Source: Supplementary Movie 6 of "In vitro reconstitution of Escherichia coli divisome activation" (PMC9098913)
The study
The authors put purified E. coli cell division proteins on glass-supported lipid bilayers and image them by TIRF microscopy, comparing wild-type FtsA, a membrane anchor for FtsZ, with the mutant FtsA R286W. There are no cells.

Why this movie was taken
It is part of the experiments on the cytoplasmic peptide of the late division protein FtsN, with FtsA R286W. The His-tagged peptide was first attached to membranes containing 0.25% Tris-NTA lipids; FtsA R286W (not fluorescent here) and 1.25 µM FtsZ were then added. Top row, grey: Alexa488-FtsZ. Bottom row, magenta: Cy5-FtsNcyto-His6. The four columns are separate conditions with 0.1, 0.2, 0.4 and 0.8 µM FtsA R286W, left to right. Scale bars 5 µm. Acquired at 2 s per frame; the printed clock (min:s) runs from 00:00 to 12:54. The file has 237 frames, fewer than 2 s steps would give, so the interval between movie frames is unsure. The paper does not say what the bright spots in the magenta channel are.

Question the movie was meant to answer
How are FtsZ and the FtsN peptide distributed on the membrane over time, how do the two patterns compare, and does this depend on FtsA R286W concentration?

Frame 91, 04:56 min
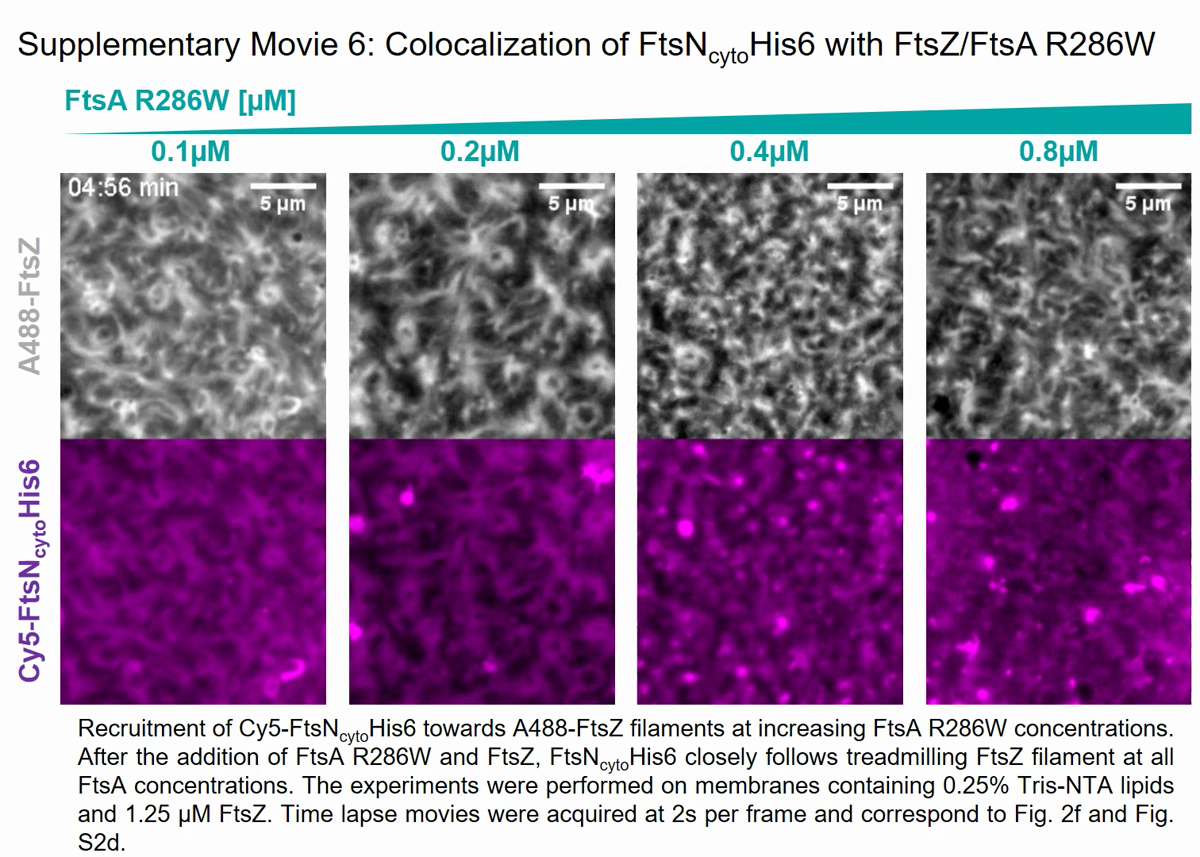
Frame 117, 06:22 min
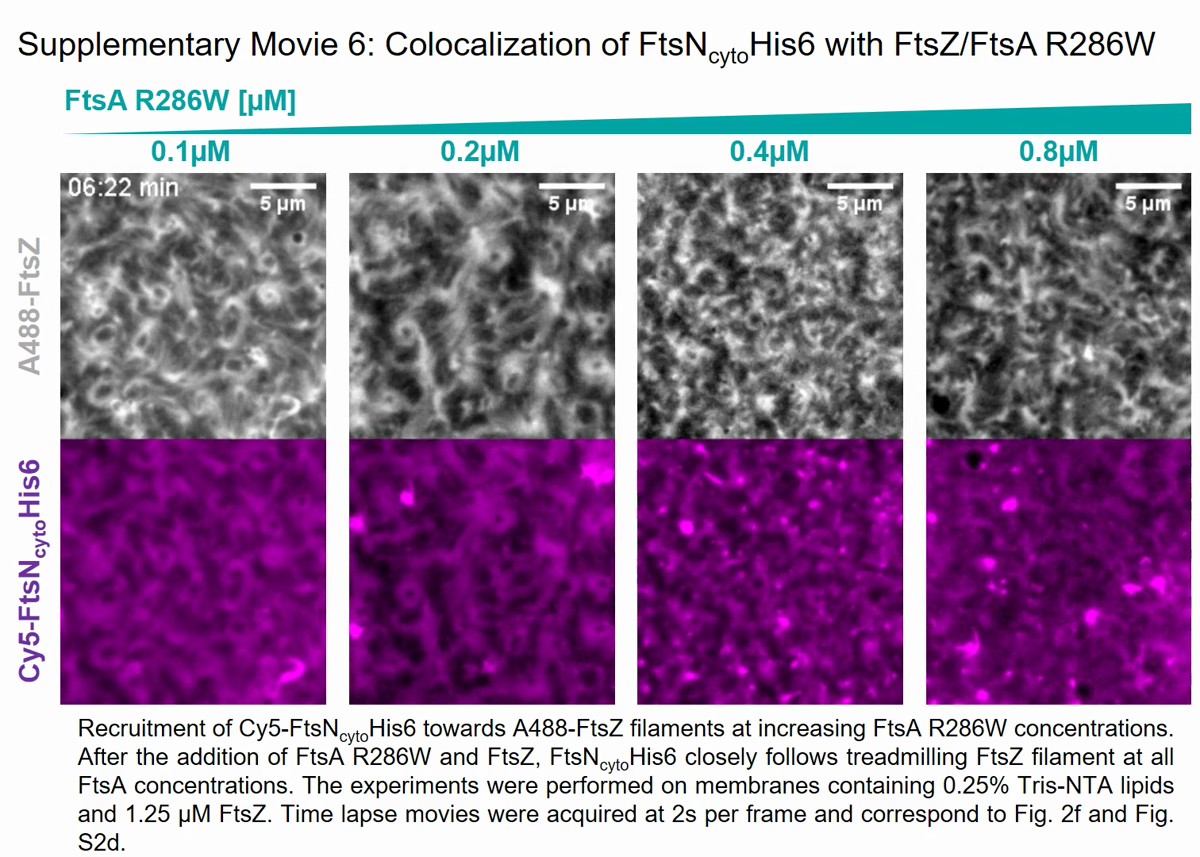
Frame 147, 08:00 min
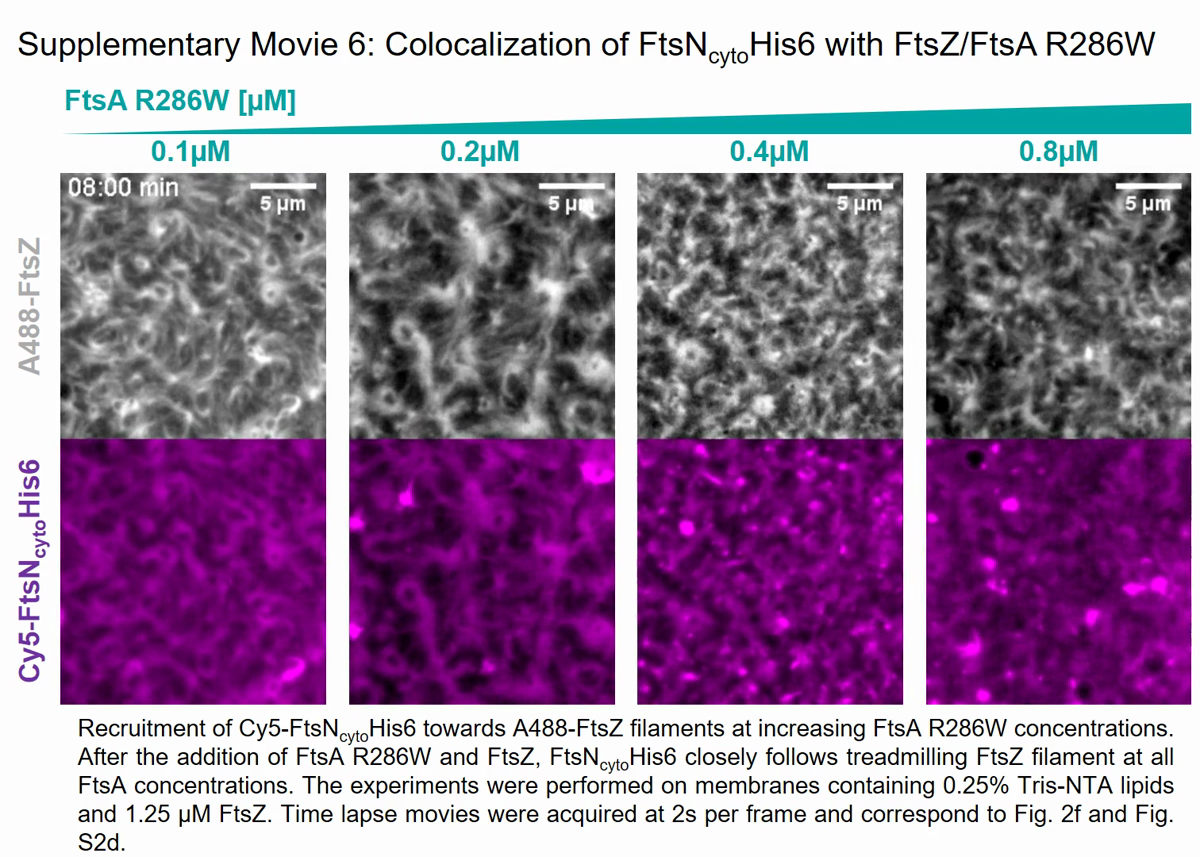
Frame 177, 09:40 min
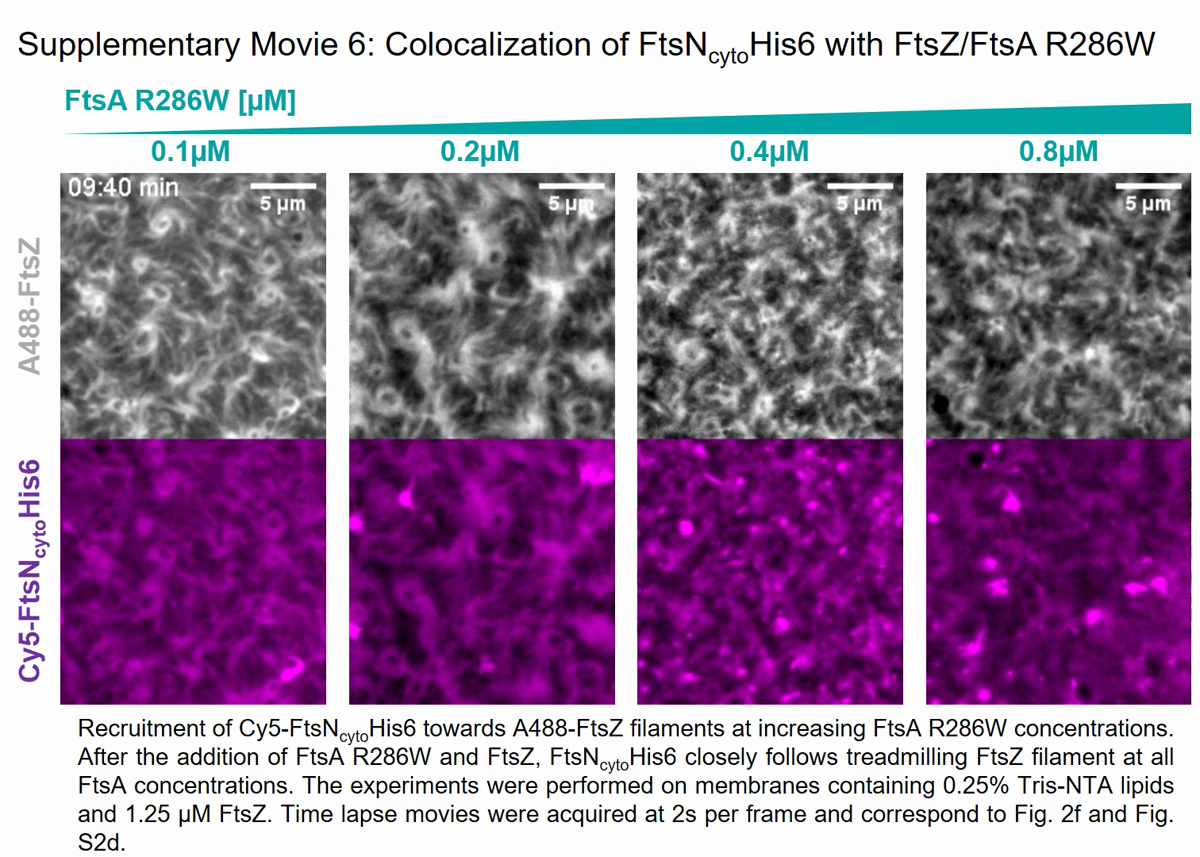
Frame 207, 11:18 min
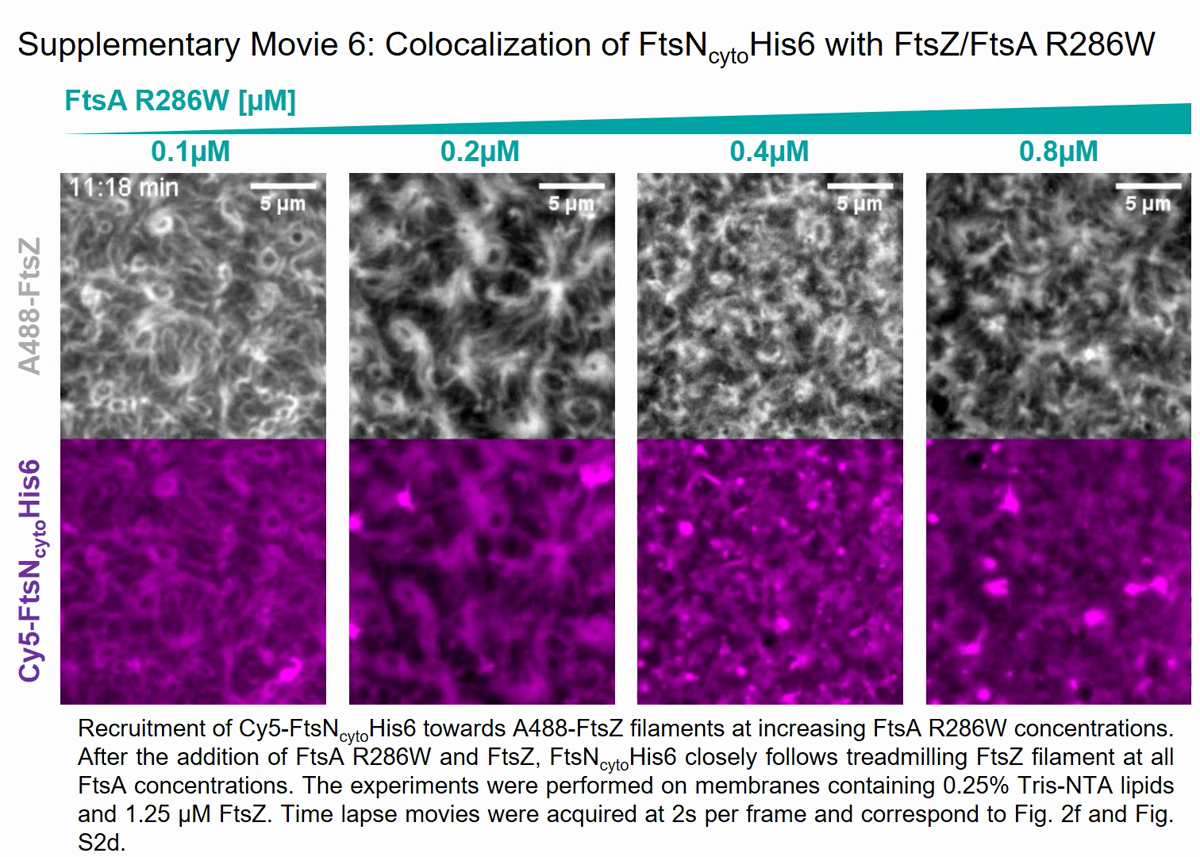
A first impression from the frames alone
A lasting aster-like star coexists with rotating rings on one membrane. FtsZ builds a branched junction by about 4:00 that becomes a star by about 8:50 and stays in place to the end, with fine strands streaming from it. Rings in the same field rotate in one sense, but the notes find no consistent circulation in the star. Inference: treadmilling filaments may form two kinds of organised centre under the same conditions, a vortex where filaments follow one another around and an aster where oppositely directed or outward-pointing filaments meet. A static protein knot is the simpler alternative.

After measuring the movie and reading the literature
Protein strands flow into a lasting bright star
In one field of an artificial membrane, purified bacterial division filaments built a single long-lived bright star into which moving fluorescence steps ran from most sides at about 50 nanometres per second, while three ring-shaped whirls measured in the same field turned at the same speed.

What is missing comes first: exchange of FtsZ in the star's core was not measured, filament polarity was not seen directly, and there is one star in one field. A full aster should have flow winding +1 at all radii; this test failed beyond 12 px.

Purified FtsZ treadmills on membranes: filaments grow at one end and shrink at the other. The known collective result is rotating rings and moving bands. In the 0.2 µM FtsA R286W column, 1 of 4 columns, a bright branched star also forms. A junction is visible at frame 74; one core settles by frame 110 and stays within about 0.4 µm to about frame 225, when its peak shifts along one arm. Drift, repeats and saturation do not explain it.

The first reader asked whether it is a second organised centre or a static knot, and saw strands streaming from it. I measured moving fluorescence steps using only the part of the correlation that reverses when the movie is played backwards. Around the star the movement is inward in 11 of 12 sectors (mean inward cosine 0.77 close in), with little circulation near the core; around rings it is tangential. Reversal flips the sign and 0 of 60 shuffles reach the value at the star, though over the whole field the margin is narrow in this score (0.77 against 0.72) and wide when weighted by amplitude (13.8 against 3.8). Inward speed is 46-58 nm/s; 3 of 3 rings move at 49-57 nm/s. So the strands run into the star, probably by the same treadmilling.

It is not clearly a separate class. Flow sinks above shuffles occur in all 16 panels of four movies; the star is the strongest (next 11.4, in the 0.8 µM column), and 0 of 12 panels in other movies match it. Inflow goes with FtsZ brightness in 14 of 16 panels and not in 2. Nothing can be said about the need for FtsN, R286W or concentration.

A wholly inert aggregate is less likely: no bright FtsN spot lay there beforehand and FtsN rises as the star forms. A slow core or a hidden defect remains possible; the core looks steadier than 2 of 3 rings. FtsN's own inward signal is too weak to claim.

Figures 1 and 2 and the searched text and review file do not report the star; Fig. S2d was not available. The nearest opened work reports rings, bands and half-integer defects in the same system, and no integer defects in its data. Loose and Mitchison 2014 could not be opened. I call it a new case of a known kind: one lasting, incomplete convergence site of treadmilling FtsZ beside rotating rings.

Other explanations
(1) Static or slowly exchanging knot. Inflow around it argues against a wholly inert structure, but the core was not tested and looks steadier than 2 of 3 rings (pattern autocorrelation at 25 frames 0.86 vs 0.77 and 0.72; the third ring 0.90). A slow core fed by treadmilling fits all data. About 15-20%.
(2) Pinning by a membrane or glass defect or an unlabelled aggregate. Not excluded: membrane and FtsA are unlabelled. It may coexist with the main explanation as its origin; about 30% as a contributing cause.
(3) Chance strongest sink in a disordered polar flow field. Not excluded with 1 star; sinks occur in 16 of 16 panels measured. This is compatible with the main explanation and limits it.
(4) Bias toward bright places. The first peak-finding analysis was open to this; the midpoint-centred, variance-normalised, antisymmetric version with reversal and shuffles counters it.
(5) Inward spiral. Rings also show inflow (cosine up to 0.46 and as low as -0.13) but tangential 0.58-0.92, against -0.23 to +0.20 at the star within 44 px; farther out at 44-56 px the star field has +0.45 tangential, probably from neighbouring rings. About 5%.

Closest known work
Nearest opened: PMC10709145 (passages). Same: FtsZ treadmilling on bilayers with FtsA, rotating rings coexisting with moving polar bands; half-integer defects at high density. It predicts integer defects only for very rigid filaments and says they were never observed in the data. Left as new: one long-lived inward convergence site beside rings, with FtsA R286W and the FtsN peptide; since winding is +1 only within 12 px, it does not clearly contradict that statement.
PMC11473364 (passages opened): treadmilling filaments growing against each other dissolve and the field aligns; no asters in the passages found. Differs: here a convergence site persists.
PMC6917738 (keyword passages opened): ZapA and FtsZ; no asters in the passages found.
PMC5979038 (abstract only): chiral FtsZ vortices. PMC5316839 (abstract only): actin vortices, stars and asters in HeLa cells, a different polymer.
Loose and Mitchison 2014 (PMC4019675) could not be opened and may hold an earlier image.

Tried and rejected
Lag-1 correlation: pulled to zero displacement, median 0.3 px. Lag-2 peak finding: possible brightness bias, replaced. 25-frame windows: FtsZ inflow at the star 0.48-0.79 in the 5 windows from frame 130, 0.09-0.26 in the 5 before; the noise of such windows was not measured (86-frame shuffles already reach 0.40), so no onset is claimed. FtsN flow in the same windows scatters from -0.16 to 0.53, so I dropped the claim that FtsN is carried in. Full +1 aster: fails beyond 12 px. Sinks are bright places: correlation r 0.22-0.72 in 14 of 16 panels, but -0.05 and -0.12 in 2 (Movies 3 and 1, both 0.1 µM), and some of the 14 are only about two shuffle SD above the null. Radial kymographs show tracks but are not decisive by eye. No dependence on FtsN, R286W or concentration is claimed with one field per condition.

